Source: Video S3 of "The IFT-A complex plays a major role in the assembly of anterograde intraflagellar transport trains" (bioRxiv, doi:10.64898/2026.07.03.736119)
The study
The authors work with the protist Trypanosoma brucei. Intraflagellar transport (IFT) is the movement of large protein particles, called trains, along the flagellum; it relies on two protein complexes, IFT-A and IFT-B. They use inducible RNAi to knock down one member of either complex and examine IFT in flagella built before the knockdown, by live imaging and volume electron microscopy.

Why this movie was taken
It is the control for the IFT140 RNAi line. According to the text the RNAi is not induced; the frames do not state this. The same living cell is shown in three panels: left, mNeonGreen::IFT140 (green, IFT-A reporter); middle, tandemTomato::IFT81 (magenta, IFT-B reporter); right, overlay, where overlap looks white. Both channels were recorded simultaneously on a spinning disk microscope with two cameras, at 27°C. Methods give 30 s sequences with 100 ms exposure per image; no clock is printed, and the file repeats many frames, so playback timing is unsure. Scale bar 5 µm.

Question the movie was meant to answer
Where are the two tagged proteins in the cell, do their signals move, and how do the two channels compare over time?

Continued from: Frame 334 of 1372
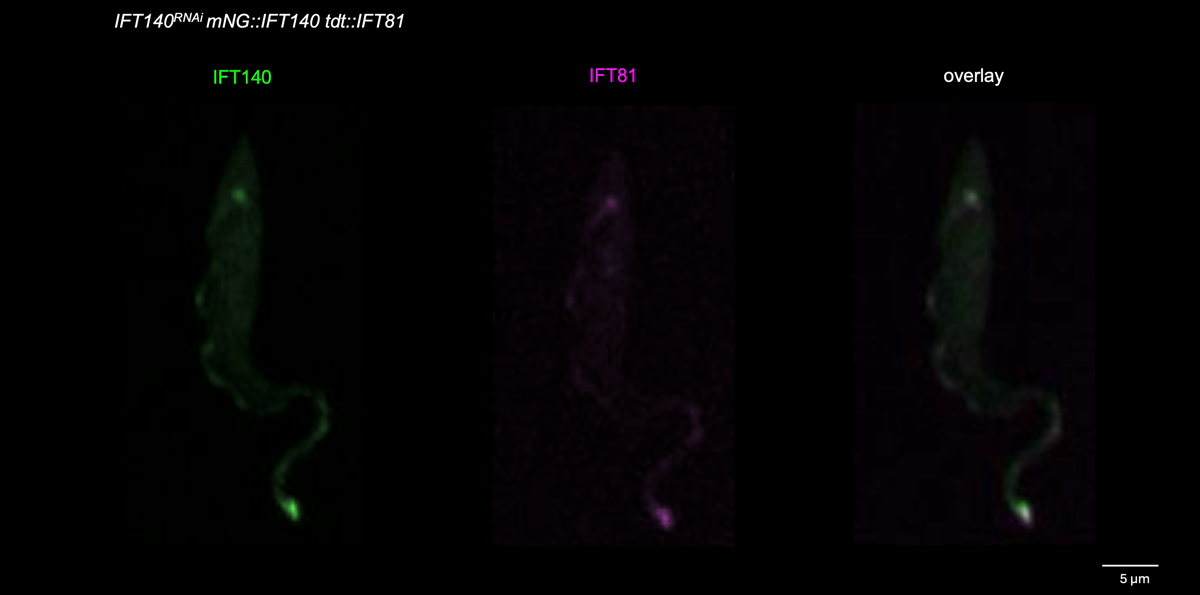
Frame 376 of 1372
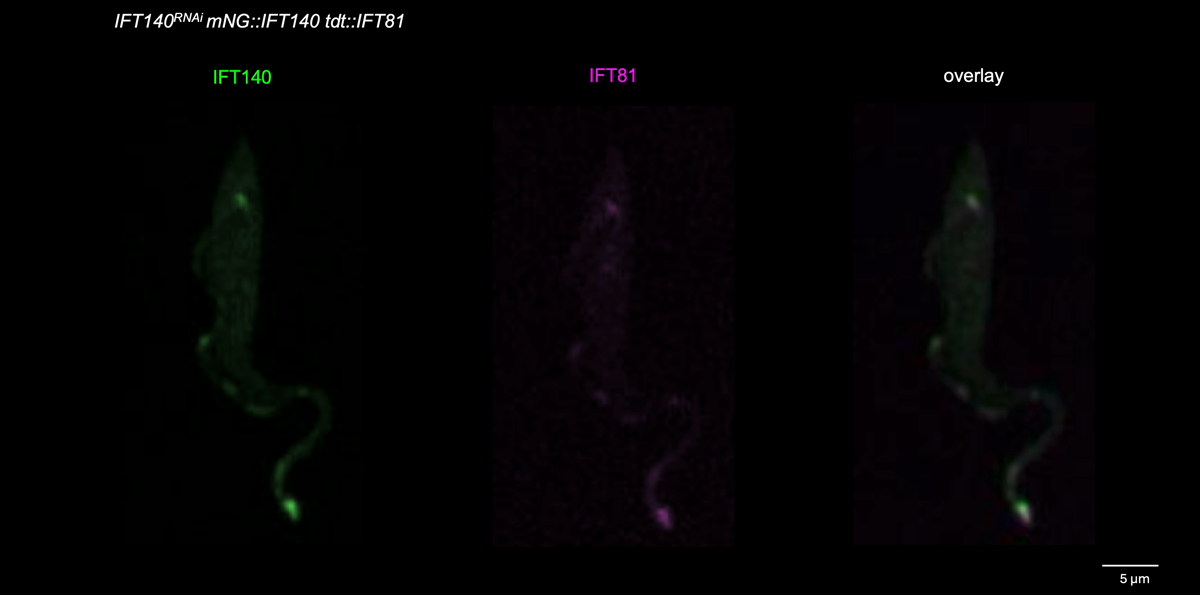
Anterograde trains keep moving through the flagellum, now as several short units with IFT140 and IFT81 still together. The train beyond the bend draws down toward the tip, its main signal shifting roughly 4–5 µm and leaving the bend dim in both channels. Its remaining material lies just behind the tip pool, which shows no clear gain, so delivery is not resolved.

Behind it, the elongated signal along the anterior body breaks into separate patches. The leading one passes the anterior end of the body onto the start of the rise, and two more follow. They could be distinct trains or one uneven, stretched train.

The mid-body patch leaves its place, and a compact spot persists at the next forward curve. It probably derives from that patch, but a flagellum turning along the viewing axis there could also concentrate signal. The attached flagellum now bulges nearer the base and carries faint signal of both proteins, so wave motion complicates tracking newly entering trains. No retrograde train can be followed.

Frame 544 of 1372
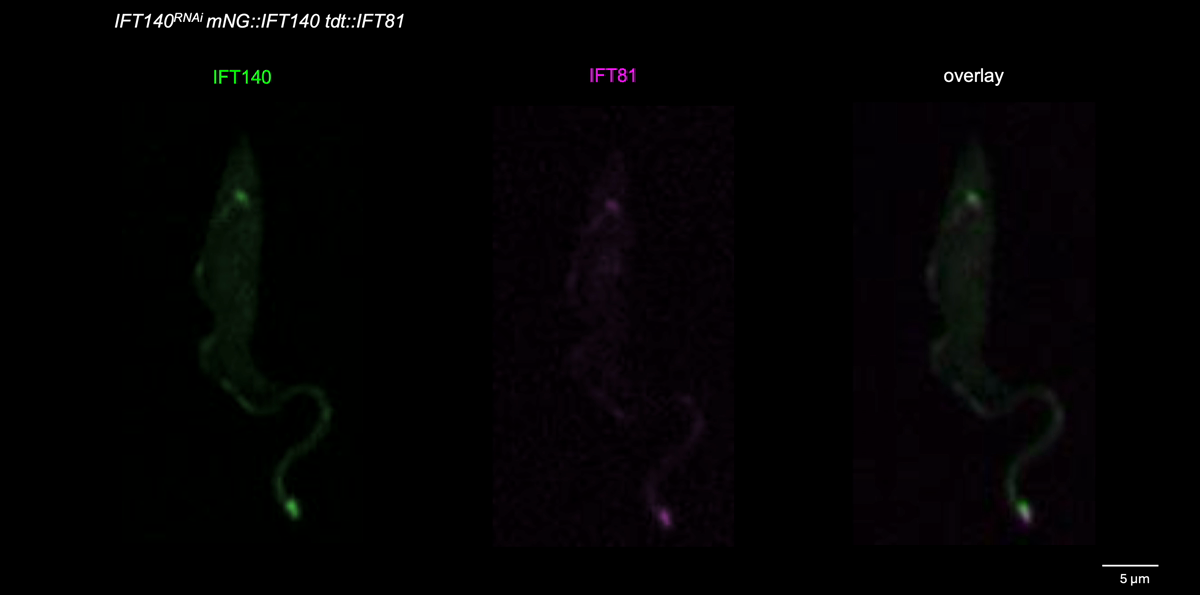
Anterograde traffic continues without a break, and about five trains carrying IFT-A and IFT-B together reach the far end of the free flagellum in this longer interval. One can be followed almost the whole way: it leaves the forward curve of the attached flagellum near frame 400, crosses the rise and bend, and is just behind the tip at the end, roughly 22 µm further on.

Trains do not all keep the same pace. Between frames 390 and 445 one on the bend slows to about a third of the usual rate; a follower apparently catches it, and the two then run on at normal speed as one brighter signal. Both proteins slow together, so the whole train is held up.

On the attached flagellum, signal stays at the forward curve for about 100 frames before trains leave it. Either cargo queues there, or the flagellum turns along the viewing axis and concentrates whatever passes. The mid-body bulge changes shape, which makes newly entering trains hard to follow. The tip pool ends about 15% dimmer in both channels, so departures now outweigh arrivals unless bleaching or focus contributes. The base pool persists, and no single retrograde train can be followed.

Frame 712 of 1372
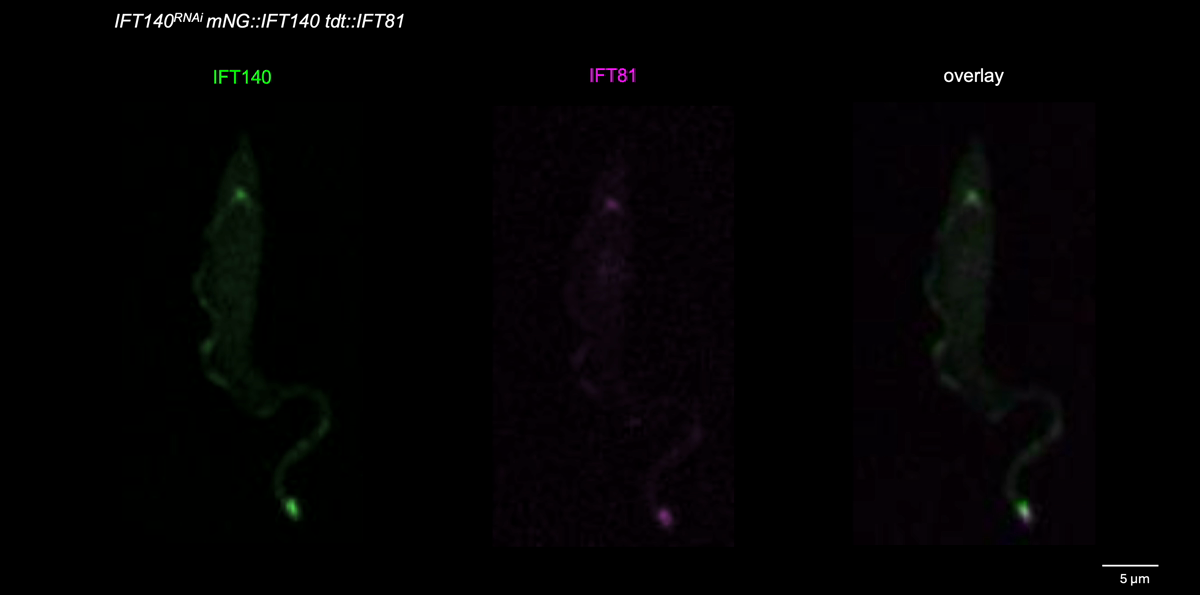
Anterograde transport continues, and about five trains carrying IFT-A and IFT-B together run down the far side of the bend to the tip. Behind them, another train moves from the anterior body over the rise and around the bend, roughly 12 µm from frame 620 onward, leaving the stretch behind it dim. IFT81 is weaker than IFT140 but follows the same tracks, so IFT-B does not lag IFT-A.

On the proximal flagellum, a patch of both proteins appears, passes the mid-body and probably reaches the forward curve, where two neighbouring patches stand at the end. The shift is roughly 10 µm, probably one train or a closely spaced pair, although the dim stretch between leaves its identity uncertain. The attached flagellum also changes its undulation, but the progression is much longer than the bulge's shift, so wave motion alone does not explain it.

The tip pool first dims, then gains about a third in both channels between frames 600 and 695 as successive trains arrive. This fits a pool filled by arrivals and drained by departures, although focus could contribute. The base pool persists, and no single retrograde train can be followed.

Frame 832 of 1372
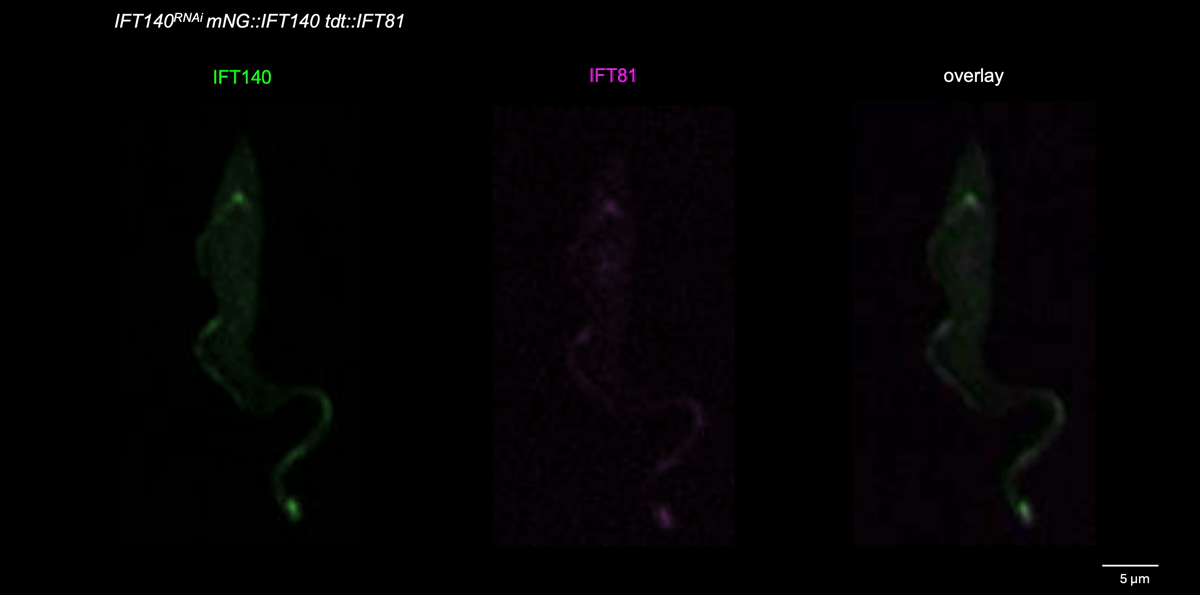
Anterograde transport continues, and one train can now be followed along much of the attached flagellum. A patch of IFT140 and IFT81 on the proximal flagellum passes around the mid-body bulge and reaches the forward curve, a steady advance of roughly 8–9 µm. This is about half the distance that trains on the free flagellum cover in the same time. Trains may start slowly, or the undulating attached flagellum may hide part of the path by tilting along the viewing axis.

Ahead of it, the two neighbouring trains leave the forward curve, pass the anterior end of the body and cross the rise. Signal of both proteins then lines the bend and its far side, while the anterior end of the body empties again. IFT81 is clearer there than before, so its earlier weakness was at least partly sparse traffic or focus, not bleaching alone.

The tip pool loses more than a quarter of its signal in both channels. After one train arrives near frame 760, almost nothing reaches the tip for the rest of the interval. The body signal holds steady, so bleaching does not explain the loss; unreplaced departures fit best, with focus as the alternative. No single retrograde train can be followed.

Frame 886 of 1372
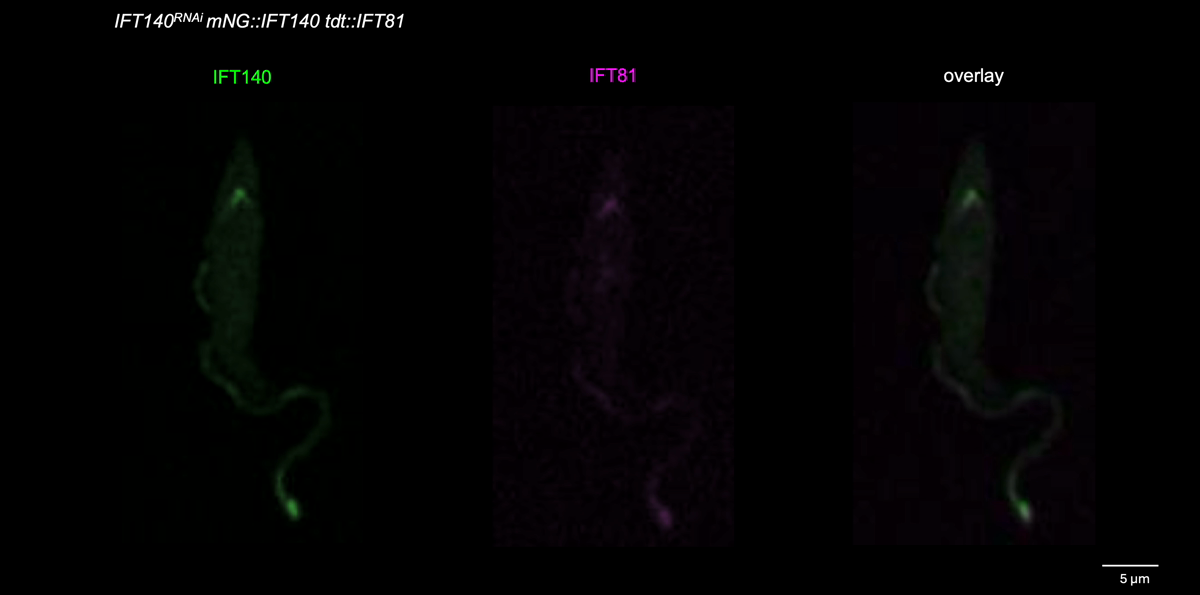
Anterograde transport moves two groups of trains onward, each with IFT-A and IFT-B together. Two trains that lined the bend and far side of the free flagellum run down to the tip, leaving the bend dim. IFT81 fills the gap that lay just behind the tip pool, and the pool itself recovers, by about 15% in IFT140 and less in IFT81. The pool refills as delivery resumes, which supports a tip store that turns over.

Behind them, the signal along the anterior body stretches forward, and its leading part passes the anterior end of the body and climbs the rise, an advance of roughly 5–7 µm. The train from the mid-body follows it through the forward curve onto the anterior body. IFT81 follows the same paths, more faintly.

On the mid-body bulge, several short IFT140 tracks run forward one after another over 3–4 µm, so new trains keep replacing those that leave; the bulge itself moves much less. The base pool persists, and no single retrograde train can be followed.

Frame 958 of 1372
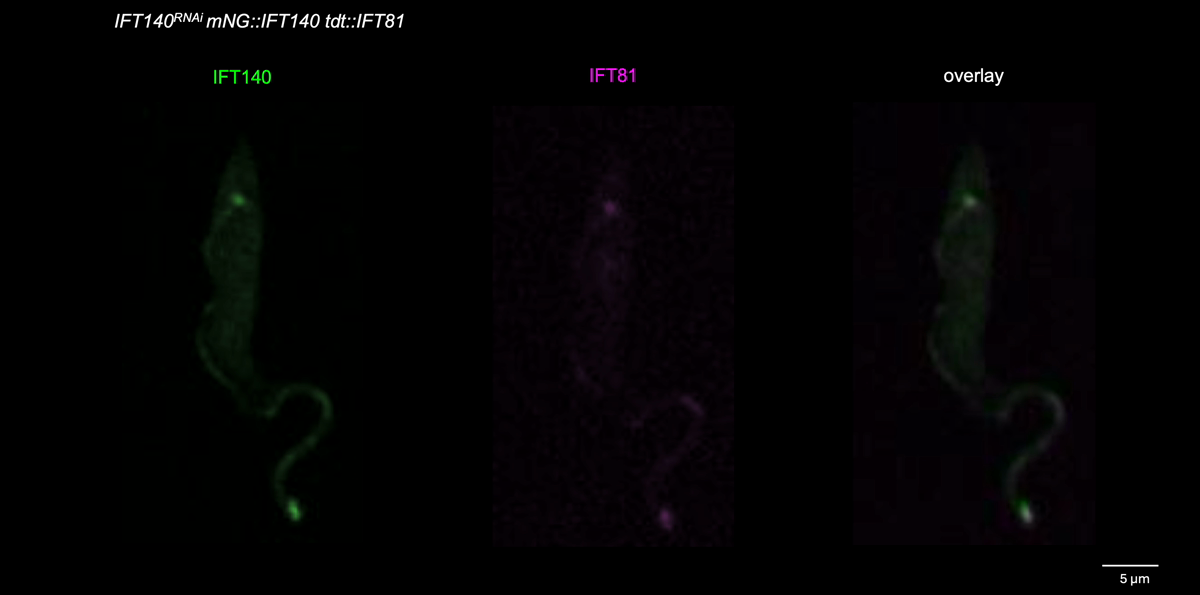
Anterograde transport carries another train from the attached flagellum onto the free portion, with IFT140 and IFT81 still together. The leading material along the anterior body gathers into a patch, passes the anterior end, climbs the rise and reaches the bend, a steady advance of roughly 9 µm. IFT81 ends on the bend with IFT140, while a shorter trailing patch stands at the start of the rise. Ahead, both proteins thin just behind the tip, so the earlier material has probably joined the tip pool, which ends at the level it started.

On the attached flagellum, a new IFT140 patch at the forward curve lengthens toward the anterior end, with faint IFT81. Its origin cannot be traced. The mid-body bulge meanwhile shifts about 2 µm toward the base, opposite to the trains, so slow flagellar bending cannot be what carries the signal forward. The base signal becomes more compact in both channels, perhaps as material leaves. No retrograde train can be followed.

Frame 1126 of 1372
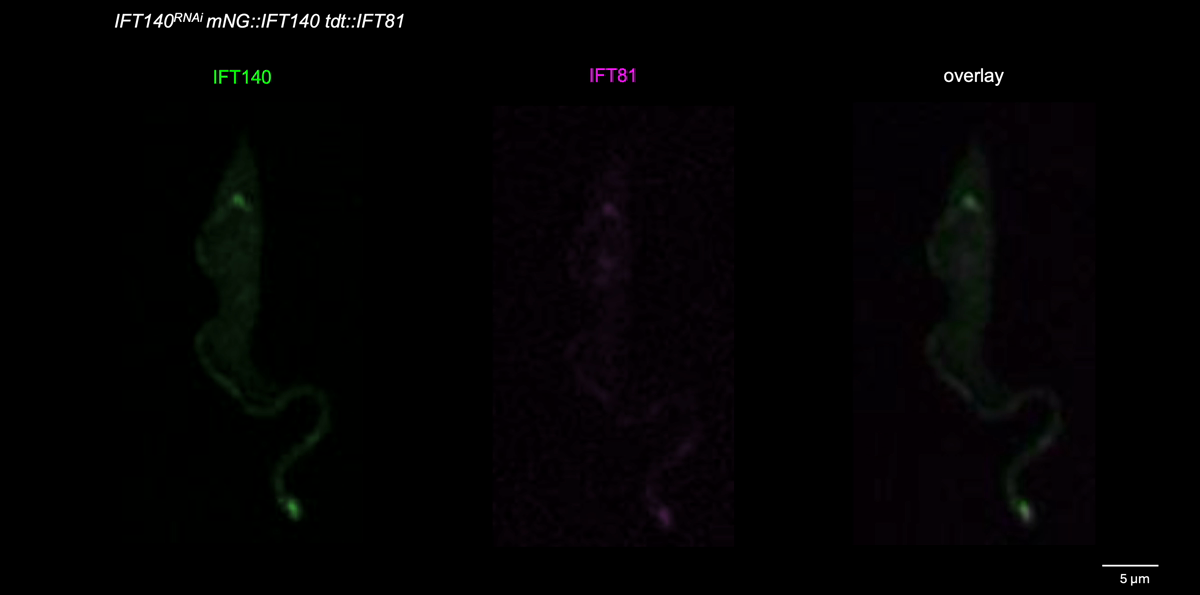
Anterograde transport sends about six trains of IFT-A and IFT-B to the tip in this longer interval and carries another well out along the free flagellum. That one starts on the anterior body, passes the anterior end, climbs the rise, rounds the bend and reaches partway down its far side, roughly 16–17 µm in all. IFT81 is faint but follows the same track as IFT140 throughout, so its weakness is not a sign that the complexes separate. The free flagellum's curve stays nearly still, so beating does not explain the advance.

On the attached flagellum, two patches at the forward curve spread and give way to an elongated IFT140 signal along the anterior body, with faint IFT81, probably the next train or a merged pair. Closer to the base, a train of both proteins moves from the proximal flagellum across the mid-body bulge, so at least some of the short-lived spots there are trains, although the bulge also enlarges and complicates tracking. Base and tip pools persist without lasting growth, as steady arrivals matched by departures would produce. No single retrograde train can be followed.

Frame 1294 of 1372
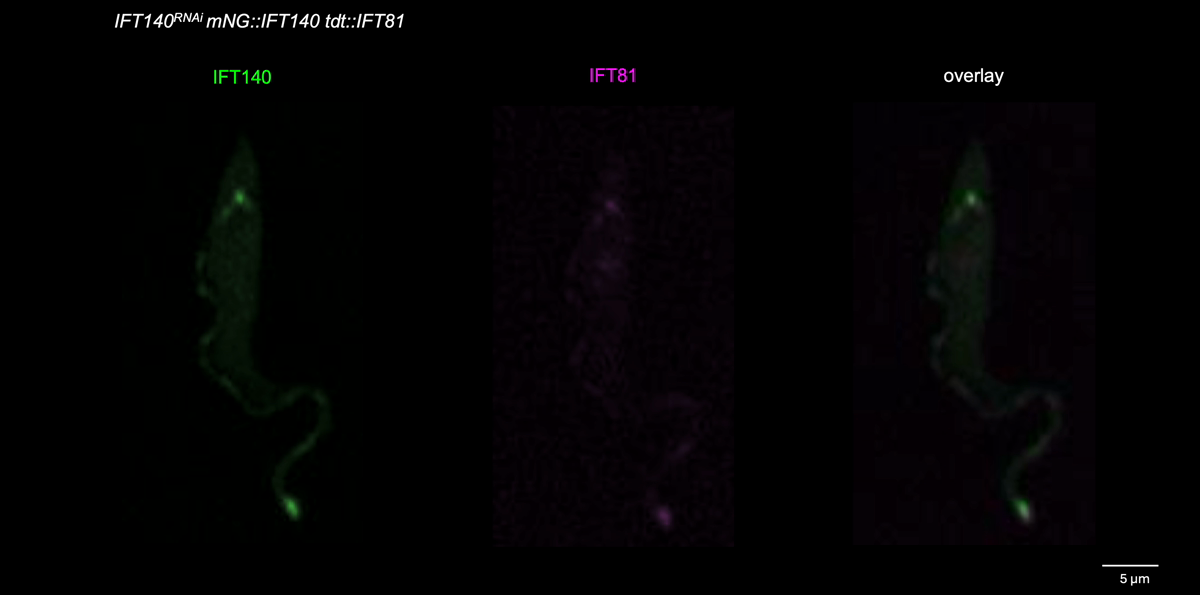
Anterograde transport sends two large trains in succession across the free flagellum, both with IFT-A and IFT-B. The elongated signal along the anterior body moves onto the bend, down its far side and into the tip, which it reaches before the interval ends. A shorter train behind it leaves the anterior body, crosses the rise and bend, and ends on the stretch leading to the tip, roughly 17 µm further on and in fairly even steps, which suggests a steady pace. IFT81 is faint but marks the same train along its path, so the complexes stay together while the free flagellum barely changes shape.

Several short IFT140 patches now line the mid-body and forward curve, and both proteins extend from the base into the proximal flagellum. This fits continued train entry, although the attached flagellum's changing ripples could break up the signal. The base pool persists. The tip pool ends slightly brighter in IFT140 but not clearly in IFT81, where bleaching may hide a gain. No single retrograde train can be followed.

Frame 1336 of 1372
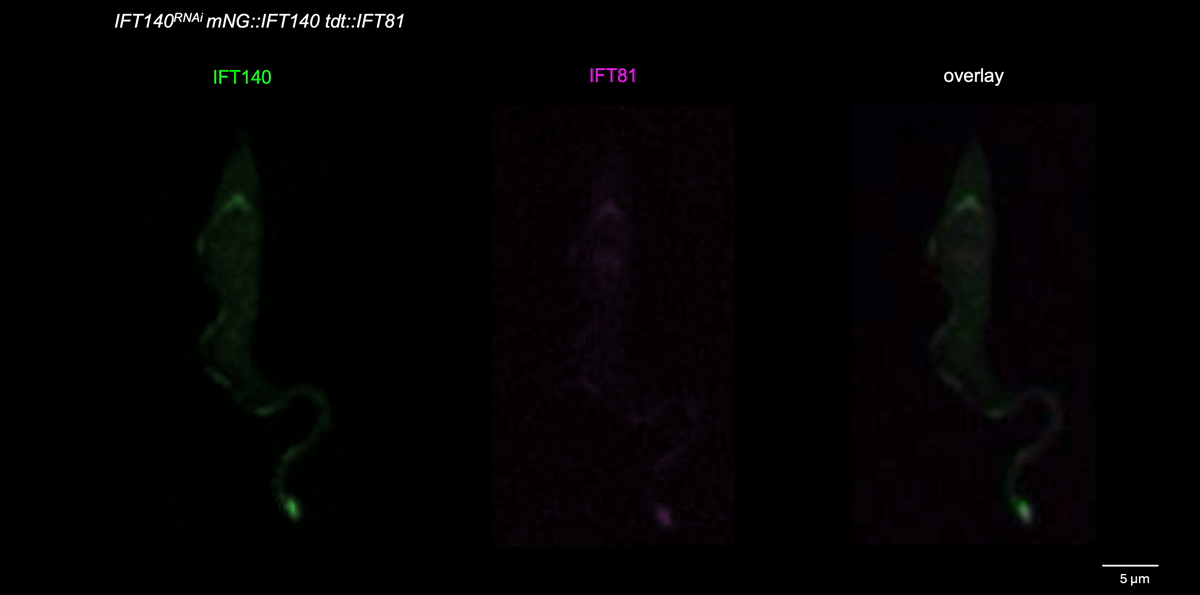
Anterograde transport brings the leading train down to the tip while the next ones move up behind it, each still carrying IFT-A and IFT-B. The train on the far side of the bend draws in behind the tip, and IFT81 then thins along that stretch. It has probably joined the tip pool, which shows no clear gain.

On the attached flagellum, an IFT140 patch on the anterior body passes the anterior end and reaches the rise, then becomes too faint to follow. Elongated signal from the forward curve follows it and forms a short patch at the anterior end, with another behind it; IFT81 faintly marks both. The undulation deepens here, so bending may sharpen these patches.

The base signal changes from a compact spot to a dimmer arch in both channels. Its flagellar side fits material entering the flagellum, but the opposite limb is unexplained; a slight tilt or focus change is possible. No retrograde train can be followed.

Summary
IFT moves protein trains along the flagellum. Other work assigns anterograde movement in trypanosomes to kinesin-2, which carries trains from base to tip, and the return to dynein (PMC4015504). In this reportedly uninduced cell, IFT140 (IFT-A) and IFT81 (IFT-B) occupy a base pool, the flagellar shaft and a strong tip pool throughout. From frame 31 to the end, trains carrying both proteins run toward the tip without a break, filling and emptying the same stretches around a nearly still bend. About 31 pass the distal flagellum, and single trains can be followed for 16–22 µm (400–544, 960–1126, 1130–1294). On the free flagellum a train covers about 0.8 µm per new image, and roughly half that near the mid-body. The attached flagellum undulates, and at 886–958 its bulge shifts toward the base, opposite to the trains. The tip pool rises and falls together in both channels. IFT81 weakens along the shaft, and the body signal also halves, so bleaching is the likely cause.

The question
The movie answers most of it. Both proteins mark the base, shaft and tip (frames 1, 175, 334). Anterograde movement is clear (31–103, 712–832, 960–1126). The two channels match closely: 30 of 31 IFT140 trains on the distal flagellum coincide with IFT81, and the match stays as good late, when IFT81 is faint. Single retrograde trains are too faint to follow, but taken over the whole movie both channels share a weak signal moving toward the base about three times faster than the anterograde trains. Retrograde transport is therefore probably present; earlier work also found return trains about twice as fast (PMC4015504). Loading at the base is not resolved. A new image appears every six frames. If images are 100 ms apart and the scale bar is right, trains would move at about 8 µm/s, against a published 2.4 µm/s at 27°C, and the flagellum would measure about 42 µm against a usual 22 µm (PMC4015504). Playback or scale may therefore be off, so distances here are best compared with each other.

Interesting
1. The tip pool swings by a fifth to a third in both channels. It gains as a large train arrives (265–301), refills with successive trains (600–695), and loses more than a quarter when almost none arrive (765–832). A store filled by arrivals and drained by departures fits; earlier bleaching work found IFT proteins spend 3–4 s at the trypanosome tip (PMC4015504). Moderately sure of the swings, less of the cause, because focus drift could contribute. Photobleaching or photoconverting the tip would measure turnover.

2. The base signal has a second limb opposite the flagellum, clear for IFT140 and weaker for IFT81, most visible when the base looks like an arch (175, 832, 1336). It could be a second pool, a new flagellum's base or a tilt effect. Low confidence in any explanation. Z-stacks with basal body and transition zone markers would test this.

3. Most trains keep a similar pace, but one slows on the bend (390–445), and a follower apparently catches it before both run on. Trains sharing a track would block one another; other work restricts trypanosome IFT to two sets of doublets (PMC4015504). Low to moderate confidence, because blur also merges signals. Super-resolution imaging of single trains could show whether they queue, fuse or pass.

